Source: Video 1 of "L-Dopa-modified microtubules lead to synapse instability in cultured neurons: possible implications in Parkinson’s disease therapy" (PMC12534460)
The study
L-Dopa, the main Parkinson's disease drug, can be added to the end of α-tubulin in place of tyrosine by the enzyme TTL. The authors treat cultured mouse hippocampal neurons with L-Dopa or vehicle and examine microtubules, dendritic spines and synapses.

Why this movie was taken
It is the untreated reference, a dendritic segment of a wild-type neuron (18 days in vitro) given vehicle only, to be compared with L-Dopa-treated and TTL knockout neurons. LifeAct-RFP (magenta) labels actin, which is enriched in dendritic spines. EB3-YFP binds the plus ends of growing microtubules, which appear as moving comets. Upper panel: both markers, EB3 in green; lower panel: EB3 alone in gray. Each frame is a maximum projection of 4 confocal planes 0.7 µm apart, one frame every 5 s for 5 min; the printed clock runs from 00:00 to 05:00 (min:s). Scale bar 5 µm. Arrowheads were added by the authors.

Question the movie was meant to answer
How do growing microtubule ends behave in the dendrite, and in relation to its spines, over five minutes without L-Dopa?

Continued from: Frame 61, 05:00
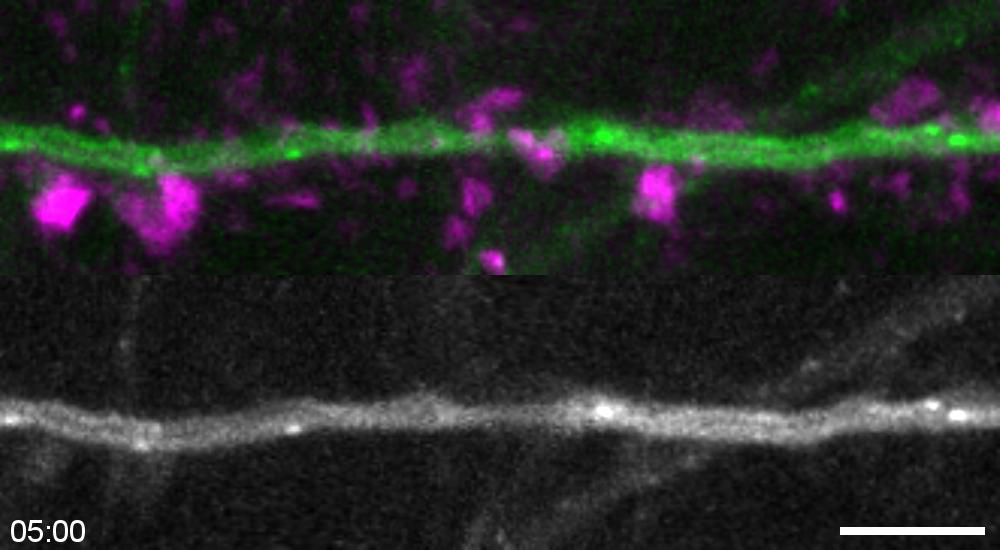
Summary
Microtubules fill the dendrite's shaft, while dynamic actin shapes its spines. EB3 binds only the fresh tubulin cap of a growing plus end, so each comet marks a microtubule elongating at that moment. From 00:00 to 05:00, plus ends grew along the shaft in both directions, usually near 0.2 µm/s and up to about 0.28 µm/s (04:25–04:50). Opposing ends passed each other without visibly stopping (about 00:20, 00:50 and 03:15), as expected for a mixed-polarity bundle.

A few ends left the shaft and mostly slowed or vanished there: one reached the dim edge of a right-hand spine (01:15–01:35), and one reached and probably bypassed a small central spine (02:15–02:50). The larger big spine had three probable entries, at 02:20, 02:35 and about 03:00–03:10. Its actin shrank, regrew, became notched and spread, including when no comet was visible inside. Growth had not visibly declined by the end, although comet numbers were not counted.

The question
Without L-Dopa, plus ends grow frequently and in both directions along the shaft. Most pass spine bases without turning in (00:30–00:55, 04:45), and departures from the shaft are short. The movie answers the shaft part clearly, through comets followed across successive frames. It answers the spine part only partly: EB3 within the larger big spine's outline at 02:20, at 02:35 and from 03:00 to 03:10 makes entry probable, but a projection of four planes cannot separate a tip inside the head from one above or below it, and a thin EB3-containing process crosses the dendrite beside this spine. The contact at 02:15 shows approach only. One segment of one cell gives no entry frequency, and this movie alone cannot show an L-Dopa or TTL effect.

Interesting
All three probable entries, within about a minute, involved the same spine, and elsewhere two ends left the shaft in turn by one route (02:55–03:30). The spine's synapse may be more active, since NMDA receptor activation raises entry frequency in other work (PMC3214068), or nearby microtubules may regrow along one route. Confidence is low, with three events. Calcium imaging with EB3 across many spines, with and without NMDA receptor block, would test the activity idea.

Several ends slowed to about 0.05–0.14 µm/s outside the bundle, though the 02:20 entry came at about 0.17 µm/s. Cortical actin or confined space might resist growth, but movement in depth would also shorten the apparent path. Confidence is moderate for the slowing, low for the cause. Fast volumetric imaging would measure true speed; mild actin depolymerisation would test resistance.

The larger big spine's LifeAct rose by about a third from 02:10 to a peak during the last entry (03:05), as if entry promoted enlargement, which other work reports (PMC3214068). Yet it regained as much after 01:10 with no comet seen inside, and its notch formed before the first entry (02:15) and again without one (03:50, 05:00). Confidence is moderate that no visible entry is needed, low that entries or the notch matter to each other. Membrane labelling, super-resolution and local Arp2/3 inhibition could test this.

